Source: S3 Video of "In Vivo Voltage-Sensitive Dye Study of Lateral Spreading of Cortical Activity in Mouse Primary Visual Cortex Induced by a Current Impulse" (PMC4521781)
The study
The authors stain the exposed right visual cortex of urethane-anaesthetised adult C57BL/6 mice with the dye RH1691, deliver a single current pulse through a microelectrode in layer 2/3 of V1, and image the population response from above.

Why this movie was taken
To compare one animal's response before and after focal gabazine (GBZ), a GABA-A receptor antagonist, ejected in anterior V1 about 500 µm anterior to the stimulation site. Left panel: control; middle: after GBZ; right: difference (GBZ minus control). Each recording averages 16 trials, with unstimulated recordings subtracted; the pulse is 50 µA. Colour shows fluorescence change (ΔF/F, -0.8 to +0.8%): green near zero, yellow to red for increases (net depolarisation, mainly subthreshold, of superficial neurons), cyan to blue for decreases. Time after stimulation is printed below, 0 to 139 ms, about 1 ms per frame. Scale bar 1 mm. Stimulation site, ejection site, area borders and orientation are not marked in the frames seen.

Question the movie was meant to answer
Does blocking GABA-A receptors locally change the evoked cortical response, and if so, where and when?

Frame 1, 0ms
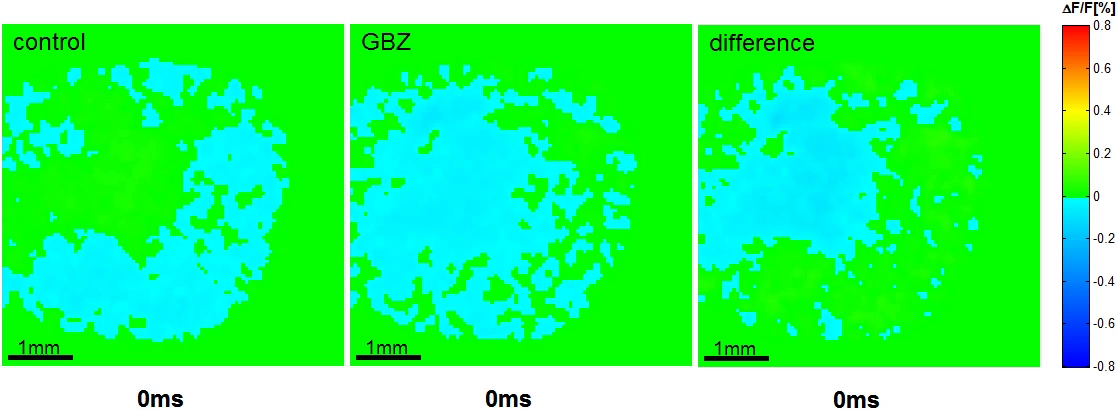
The mouse's visual cortex is essentially at rest here, with the current pulse just delivered and no focus of depolarisation yet in either condition. RH1691 sits in neuronal membranes and reports their summed voltage, mostly from layer 2/3 cells and from dendrites reaching the surface, including those of deeper pyramidal cells.

In this circuit, pyramidal cells excite neighbours and, through horizontal axons, cells farther away. They also recruit GABAergic interneurons, whose GABA-A receptors open chloride channels within milliseconds and shunt or hyperpolarise their targets. A pulse in layer 2/3 should excite axons and cells near the electrode, so excitation and inhibition follow almost together. Gabazine blocks GABA-A receptors near its ejection site, testing how far local inhibition limits the size, duration and spread of the response.

Both recordings lie close to zero, in broad patches of weakly positive or negative signal. The difference is slightly negative over a large contiguous area, roughly -0.1% at most, but the scale's abrupt step at zero exaggerates it. No evoked synaptic response could have developed yet, so this is probably residual spontaneous activity under urethane, incompletely removed by averaging and subtraction. It sets a baseline offset against which later gabazine effects must be judged.

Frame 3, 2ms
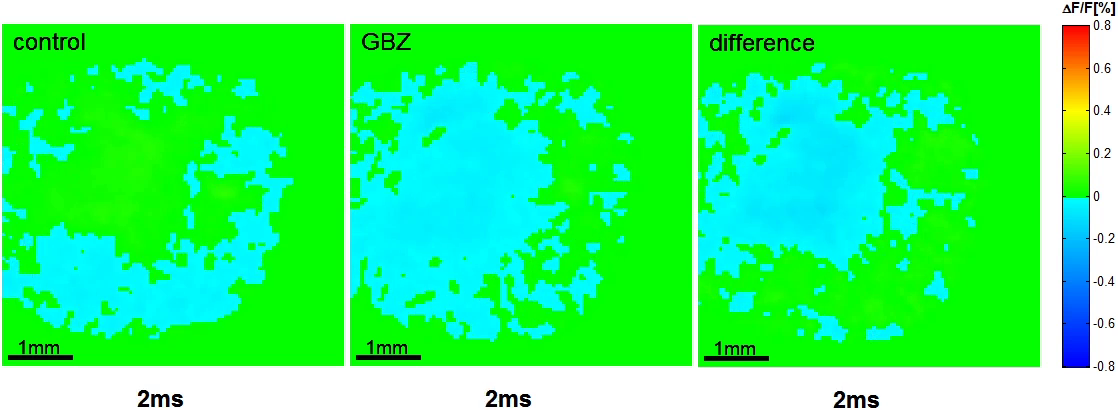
Neurons near the electrode are probably just beginning to depolarise. At 2 ms a faint focus, a few tenths of a millimetre wide and at most about 0.1%, appears at the same place in the control and gabazine recordings. It was not distinct in either at 0 or 1 ms. The signal is weak enough to need confirmation, but two separate averages agreeing on place and time make chance fluctuation less likely and suggest that this is the stimulation site.

At this delay the current has probably directly excited axons and nearby cells, with the first monosynaptic potentials starting. The focus has no clear counterpart in the difference, so gabazine has not detectably changed the onset. That would fit early direct excitation, which does not depend on GABA-A receptors, and an ejection site some 500 µm away.

The broad negative difference was there at 0 ms and deepens only slightly, so it still looks like background activity rather than an evoked drug effect.

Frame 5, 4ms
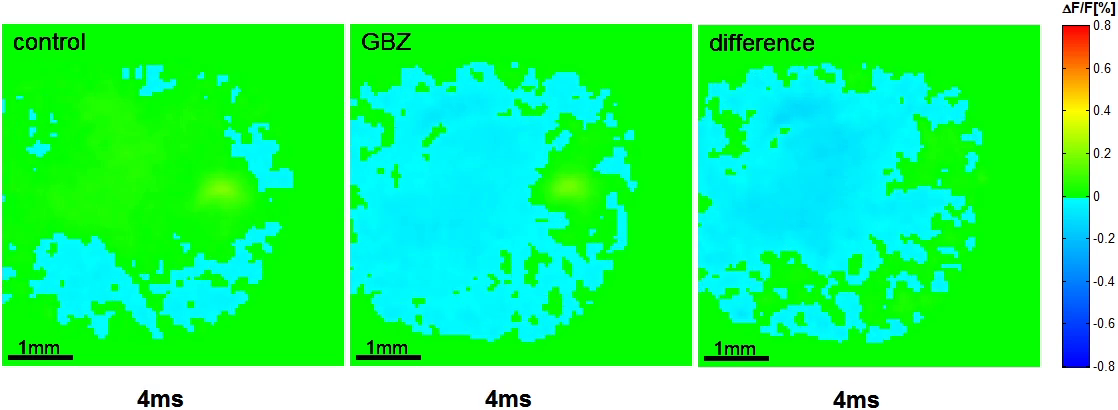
Neurons around the electrode are now clearly depolarising, which confirms the faint focus at 2 ms as the evoked response. It strengthens at 3 ms and again at 4 ms, to about 0.2%, and widens to roughly half a millimetre or more while staying in place in both conditions. A smooth rise over a few milliseconds probably reflects summing monosynaptic EPSPs, driven by axons the pulse excited directly, on top of any directly depolarised membrane. No separate distant site is active yet.

Gabazine has not visibly enlarged this early response: the difference has no positive focus at the site. Its weak negative area now reaches there, but that is no larger than the offset present since 0 ms, so I would not call it suppression. Disynaptic inhibition needs interneurons to spike first, so it is probably only starting, leaving little for gabazine to remove; limited drug spread to this site could also explain the similarity.

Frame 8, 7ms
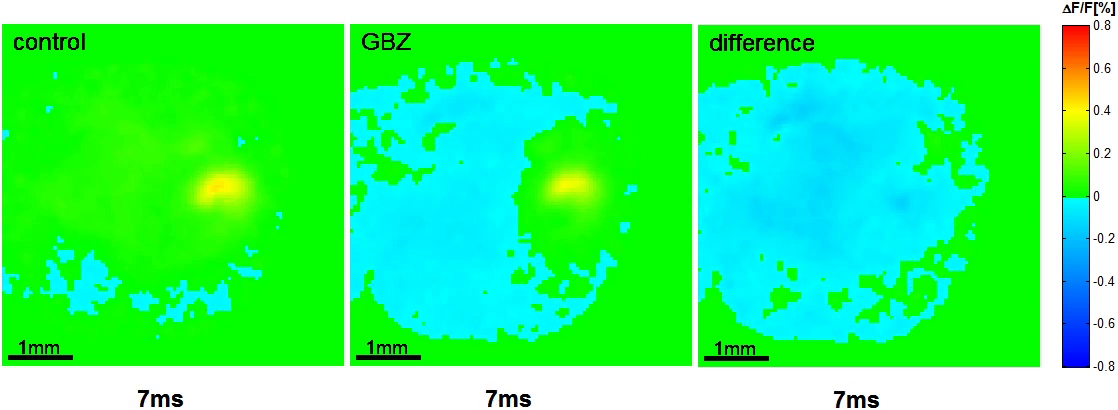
Neurons around the electrode are depolarising steeply: the focus roughly doubles between 4 and 7 ms, to just over 0.4% in control and slightly less after gabazine. It stays in place but broadens, and in the gabazine recording a weak positive surround grows to well over 1 mm along its longer axis. This probably reflects EPSPs summing locally while horizontal axons carry weaker, mostly subthreshold excitation outward. A very faint second patch, roughly 0.8 mm from the focus, is emerging in control at 7 ms but needs confirmation.

Gabazine still produces no gain. Instead, a small negative spot appears in the difference at 6 ms and strengthens at 7 ms, on the flank of the focus where the control response extends farther. It slightly exceeds the broad offset, which itself deepens a little. Disinhibition alone would predict the opposite, so trial variability, dye bleaching or a changed network state are plausible causes. If feedforward inhibition is already active here, its block is not yet visible.

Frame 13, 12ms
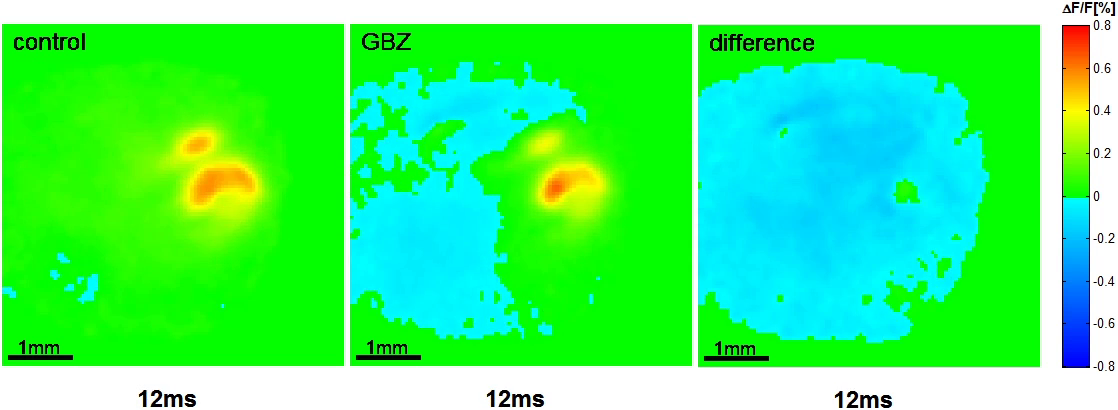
Synaptic excitation now recruits a second population of neurons. The faint patch at 7 ms is confirmed: it stays in place about 0.7 mm from the electrode focus and, by 12 ms, reaches about 0.5% in control and 0.35-0.4% after gabazine. A weaker gap separates it from the first focus, so axons probably carried spikes there to trigger local EPSPs, rather than depolarisation creeping evenly outward. It is probably lateral extrastriate cortex: in the same laboratory's recordings from 33 mice, the first separate response to V1 stimulation usually arose lateral to V1, at or near area LM, around 8 ms (PMC4751260). A patchy target within V1 remains possible. The first focus also keeps rising, and its depolarised core elongates into a curved band, though dye or vessel patterns may shape that.

Gabazine's first hint of local gain emerges at what is now the strongest part of this focus, about 0.2 mm from where the focus first appeared. A tiny positive spot appears in the difference at 10 ms and grows through 12 ms, while its negative surroundings persist. This delay fits removal of disynaptic inhibition, but the gain is small. The second population shows no gain, so widespread disinhibition is not evident.

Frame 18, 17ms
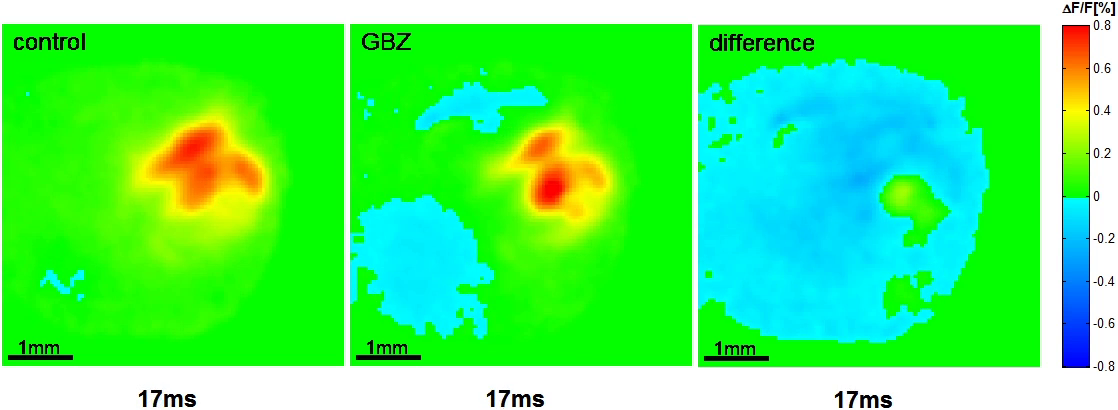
Recurrent excitation is still building, but the two conditions now differ in where it is strongest. In control, neurons at the electrode focus gain only slightly after 12 ms, while the second population climbs to about 0.75%, overtakes them, and joins them as the weaker gap between fills in. After gabazine, the strongest part of the focus keeps rising to about 0.8%, the top of the scale, and the second population reaches only about 0.65%, still partly separate.

The local gain in the difference therefore strengthens steadily to roughly 0.25%, spreading over nearly 1 mm on the side away from the second population. Its peak lies about 0.25 mm from where the focus first appeared, and that original spot has gained less than 0.1%. This now looks like real disinhibition: in control, recruited interneurons probably curb this tissue, and blocking their GABA-A receptors lets EPSPs keep summing. The second population shows no such gain; its deficit is close to the background offset, and the deepest deficit lies in the tissue between it and unrecruited cortex. Weaker drive, inhibition recruited there by the stronger focus, or trial variability could explain that. Weak depolarisation covers less cortex after gabazine than in control, about 3.6 against 6.5 mm² above 0.1%. The background offset probably explains much of this, so gabazine has strengthened the response locally without widening it.

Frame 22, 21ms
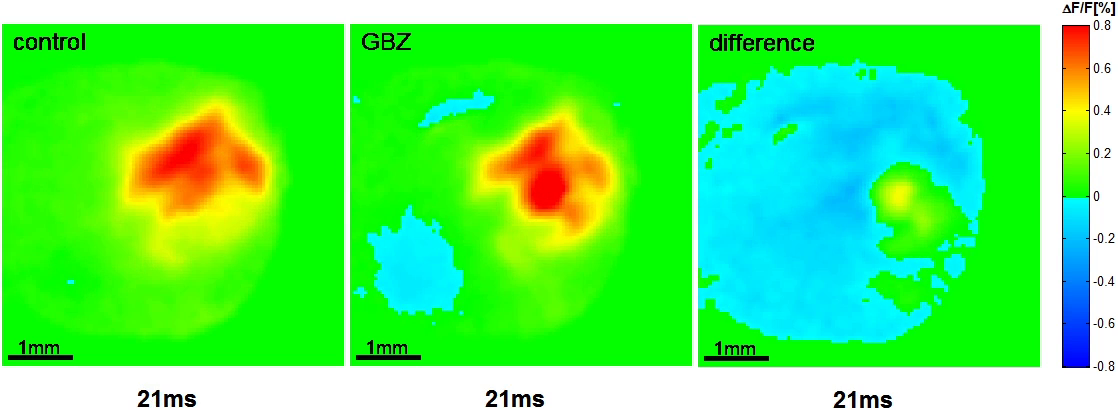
Disinhibition is now amplifying excitation strongly, but beside the electrode rather than at it. In control, neurons at the brightest part of the focus have levelled off at about 0.6% since 17 ms, whereas after gabazine they pass the top of the scale, in a core about 0.6 mm across. The difference there rises smoothly from roughly 0.25% to nearly 0.4%; added to control, this implies a clipped peak near 1%. The spot where the focus first appeared gains only about 0.13%, and the gain peak lies about 0.3 mm from it. If the second population is lateral extrastriate cortex, that offset points roughly anterior, the direction of the reported ejection site, so drug concentration could explain it. With GABA-A receptors blocked, EPSPs are probably less shunted and more neurons reach spike threshold, adding recurrent excitation.

The gain also spreads outward, mostly away from the second population. That population still strengthens in both conditions, to nearly 0.8% in control and slightly less after gabazine, and its deficit now barely exceeds zero. This weakens my suggestion that the stronger focus suppresses it. The clearest remaining deficits lie on the flanks of the response, where control depolarisation extends farther, so gabazine's effect is local enhancement rather than uniformly wider spread.

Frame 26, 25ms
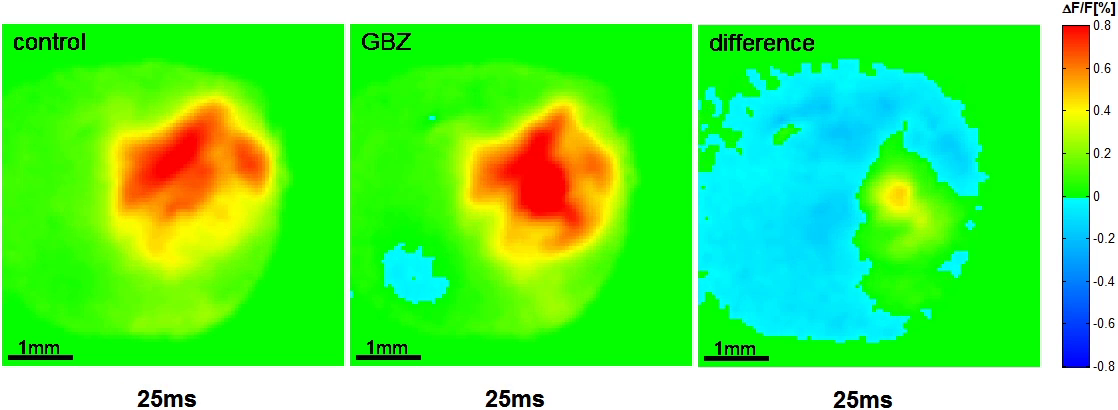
Disinhibited excitation is now spreading more than it is growing at its centre. After gabazine, the electrode focus and second population merge into one strongly depolarised core, mostly at or above 0.8%, with an arm reaching about 0.7 mm away from the second population. Control still rises too: the second population's peak broadens and the weaker surround strengthens. The peak gain, however, only creeps from about 0.4% to nearly 0.5%, more slowly than over the previous 4 ms, while a flanking ridge of about 0.25% builds along the arm.

Amplified firing at the focus probably drives more EPSPs through horizontal axons into neighbouring tissue. Drug diffusion is a less likely cause, because this spread unfolds within milliseconds of each pulse.

Near the second population, the earlier deficit becomes a very weak gain, further weakening my idea that the focus suppresses it. The flank deficit also eases. The outermost positive margin may partly reflect the background offset relaxing rather than added synaptic drive.

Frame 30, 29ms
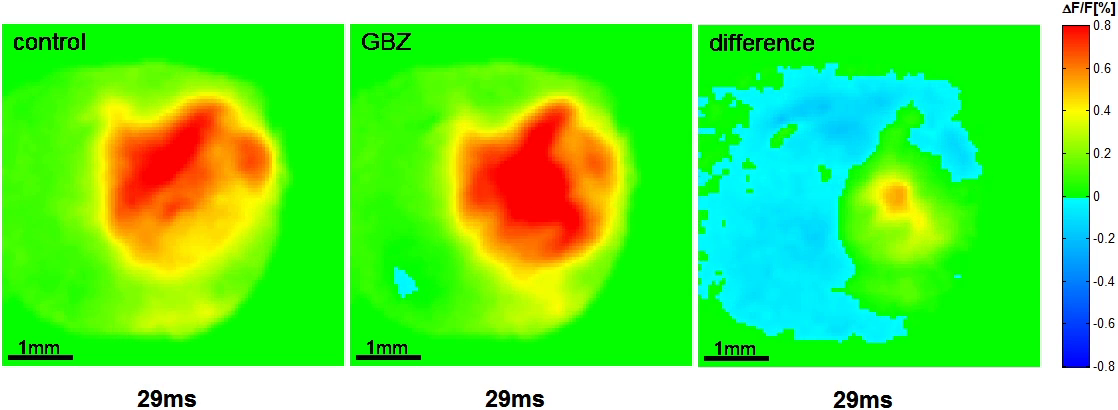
Disinhibited excitation is now recruiting tissue around its core faster than it deepens the core itself. After gabazine, the saturated core fills out and its arm thickens, so most of a patch roughly 1.5 mm across sits near or above 0.8%. The peak gain creeps only from nearly 0.5% to slightly above it, while the ridge along the arm climbs to roughly 0.3-0.35% and the weaker gain around it widens on several sides. Slowing at the centre but not around it suggests that the core is nearing a limit, perhaps from synaptic depression, reduced driving force or remaining inhibition, while horizontal axons keep exciting its neighbours.

Control neurons around the electrode focus have reached a plateau, about 0.5% where the response began and about 0.6% beside it, while cortex farther out still depolarises. Intact inhibition may therefore already be holding the focus while excitation moves outward. A separate patch on the flank, about 0.7 mm from where the focus began and about 1.1 mm from the centre of the gain, stays near 0.65-0.7% in control and is no stronger after gabazine, so the amplification remains selective. A weak distant rise, some 2 mm from the focus, appears in both conditions and does not require gabazine.

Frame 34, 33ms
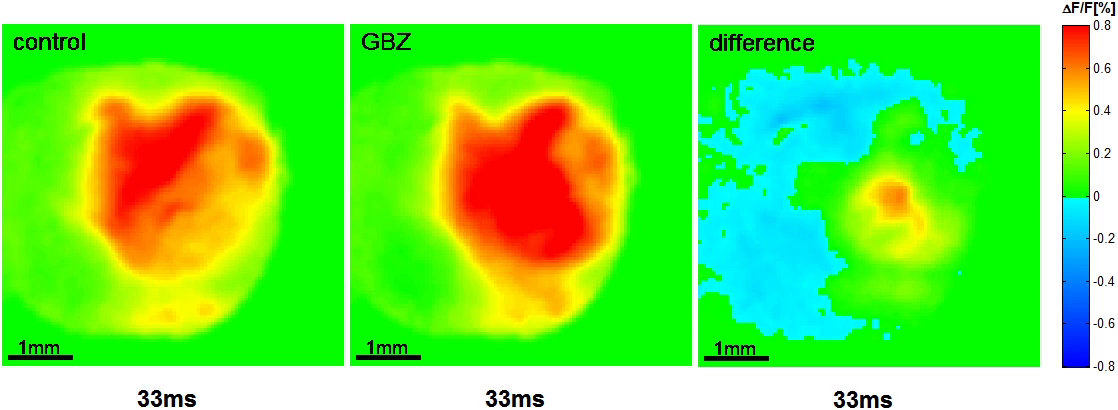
Disinhibited excitation keeps expanding through the tissue around its core, while control neurons begin to diverge by location. After gabazine, more of the arm and the side of the core toward the unaffected cortex reach 0.8%. In the difference, the peak edges up to nearly 0.6%, but the ridge along the arm rises to roughly 0.4% and curves partway around a weaker interior. This continues the pattern of neighbours catching up with a nearly saturated centre.

Control neurons near the focus and in the flank patch have begun to fall: the patch drops from about 0.65% to slightly above 0.6%, and tissue beside the focus edges down too. Repolarisation has therefore probably begun there, through inhibition or fading input. After gabazine, the same flank patch still rises slightly, so its deficit vanishes about equally because control declines and because the gabazine response catches up late.

The distant population, some 2 mm away, climbs to 0.4-0.5% in both conditions, slightly more after gabazine. Its recruitment does not require gabazine, but stronger spiking in the core may boost its input. This gain is only about 0.1%, close to the baseline offset.

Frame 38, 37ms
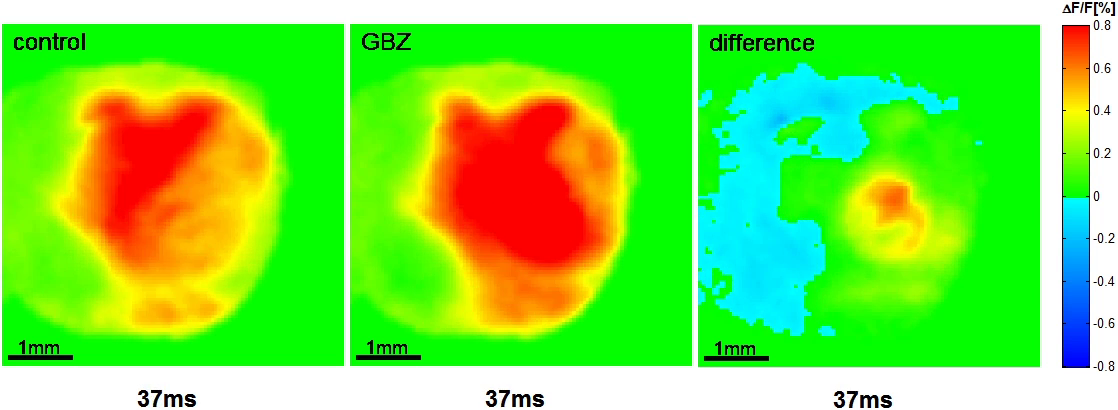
Control cortex around the electrode is now repolarising as a block while its neighbours stay excited, and gabazine prevents this locally. Between 33 and 37 ms the control focus fades toward 0.55% and the flank patch drops to about 0.55%, whereas most of the second population and the cortex on its far side remain near 0.8% and widen, leaving a contrast across a boundary. Another animal's recording in this study shows the same contrast from about 34 ms, described by the authors as a decrease within V1 set against still-active V2. The falling block here is therefore probably V1, curbed by recruited inhibition or fading drive, and the bright band at least partly extrastriate.

After gabazine, the core and arm stay above 0.8%, hiding whether they still rise. The difference peak edges up to roughly 0.65%, but with control falling, this reflects prolongation as well as extra depolarisation. Blocking GABA-A receptors would remove inhibition that normally helps end recurrent firing, so the missing fall inside the core suggests that V1's early decrease depends on GABA-A receptors.

The distant population strengthens to about 0.5-0.55% in control and 0.6% after gabazine. Its gain, now about 0.1-0.2%, exceeds the baseline offset, supporting stronger input from the disinhibited core, though relaxation of the offset may contribute.

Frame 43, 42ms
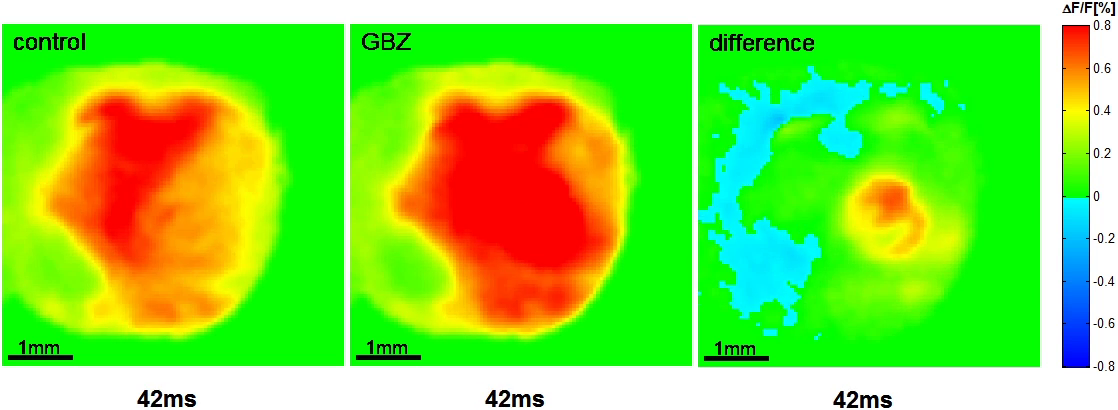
Excitation is now shifting outward in both conditions while gabazine keeps the tissue around the electrode from repolarising. From 37 to 42 ms, neurons at the control focus fade slightly further, to about 0.5–0.6%, whereas the gabazine core and arm stay above 0.8%. The difference peak barely changes at about 0.6%, and its ridge edges toward 0.5%. With the gabazine core clipped, this small growth fits prolonged excitation as control falls. The flank patch declines in both conditions, so its recovery probably reflects fading input or inhibition beyond gabazine's effective reach.

Neurons on the far side of the second population keep depolarising almost equally in both, as does the distant population, now about 0.6% in control and 0.7% after gabazine. The distant gain stays near 0.15% while the response grows, so most of that recruitment does not depend on local disinhibition. The broad negative offset shrinks steadily, making weak gains outside the core hard to attribute to gabazine.

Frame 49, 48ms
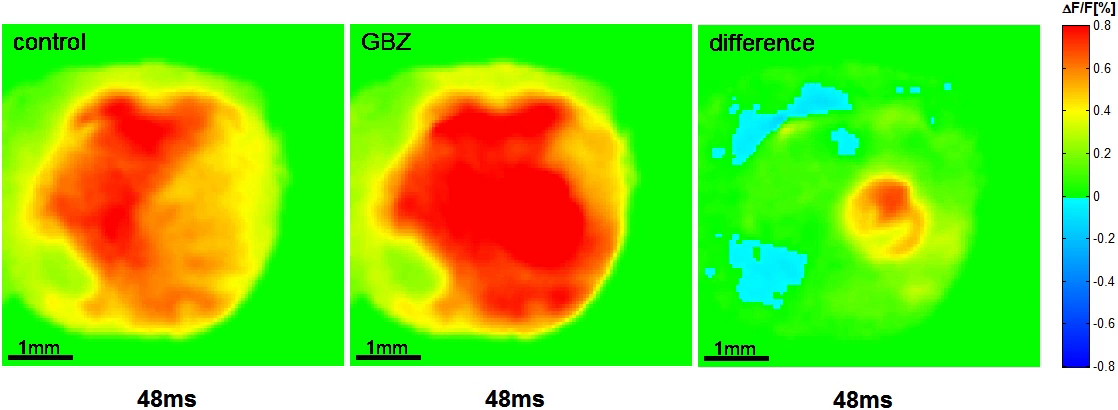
The response is now past its peak near where it began and still rising farther away, while the disinhibited core stays depolarised. From 42 to 48 ms the control focus slips to about 0.5%, and the second population and its near surroundings drop to about 0.65%. Cortex on the opposite, probably anterior, side keeps gaining in both conditions: a region about 2 mm from the electrode rises from about 0.7% to nearly 0.75% in control, and the rim beyond it from about 0.3% to 0.45%. Peak time therefore lengthens with distance, as expected if activity spreads outward and inhibition follows it. After gabazine, tissue around the core also dips below 0.8% in places, so the saturated core stands out again as its own patch.

The difference peak is now just under 0.7%, implying about 1.2% beneath the clipped core, yet the zone of strong gain stays about 1.4 mm wide. This stability suggests that gabazine's effective reach sets the zone's limits: beyond it, intact inhibition or fading input probably restrains neurons despite stronger excitation from the core.

The distant population on the other flank plateaus in both conditions. The negative offset keeps shrinking and was probably not suppression.

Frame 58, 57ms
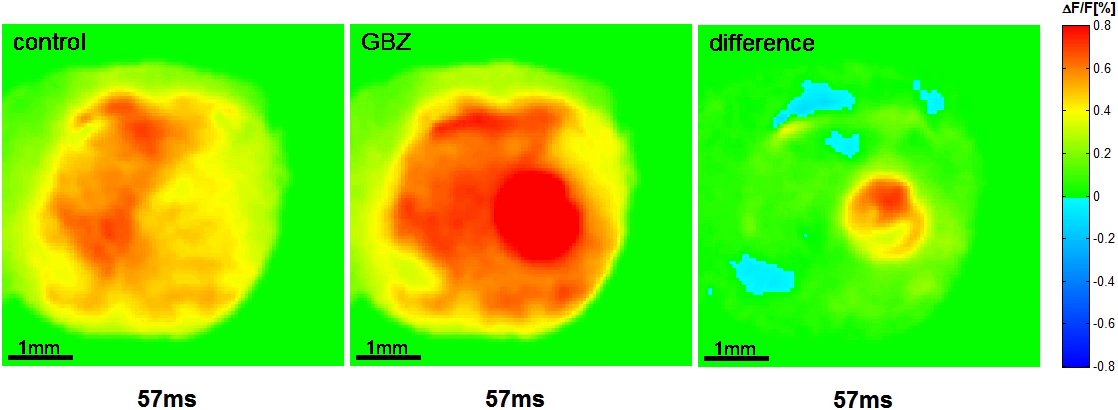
Cortex outside the disinhibited zone is now repolarising broadly, leaving the gabazine-treated core as a nearly round island of strong depolarisation. From 48 to 57 ms control activity fades smoothly almost everywhere: the electrode focus slips to about 0.4%, the second population to about 0.5%, and the late-peaking band between it and the opposite side to 0.6-0.7%. Tissue around the gabazine core declines too, mostly to 0.6-0.7%, while about 1.4 mm of core stays above 0.8%.

The difference keeps its shape and barely changes, with a peak of roughly 0.7%, centred about half a millimetre from where the response began. That matches the reported spacing between stimulation and ejection sites. Because control is falling beneath it, the clipped core is probably starting to decline as well, from about 1.2% to about 1.1%, rather than holding a true plateau. Fading recurrent drive, after-hyperpolarising currents or GABA-B inhibition could do this without GABA-A receptors.

The steep, stationary edge and this spacing strengthen the idea that gabazine's effective reach sets the zone's limits: even strong activity inside does not keep the neighbours depolarised.

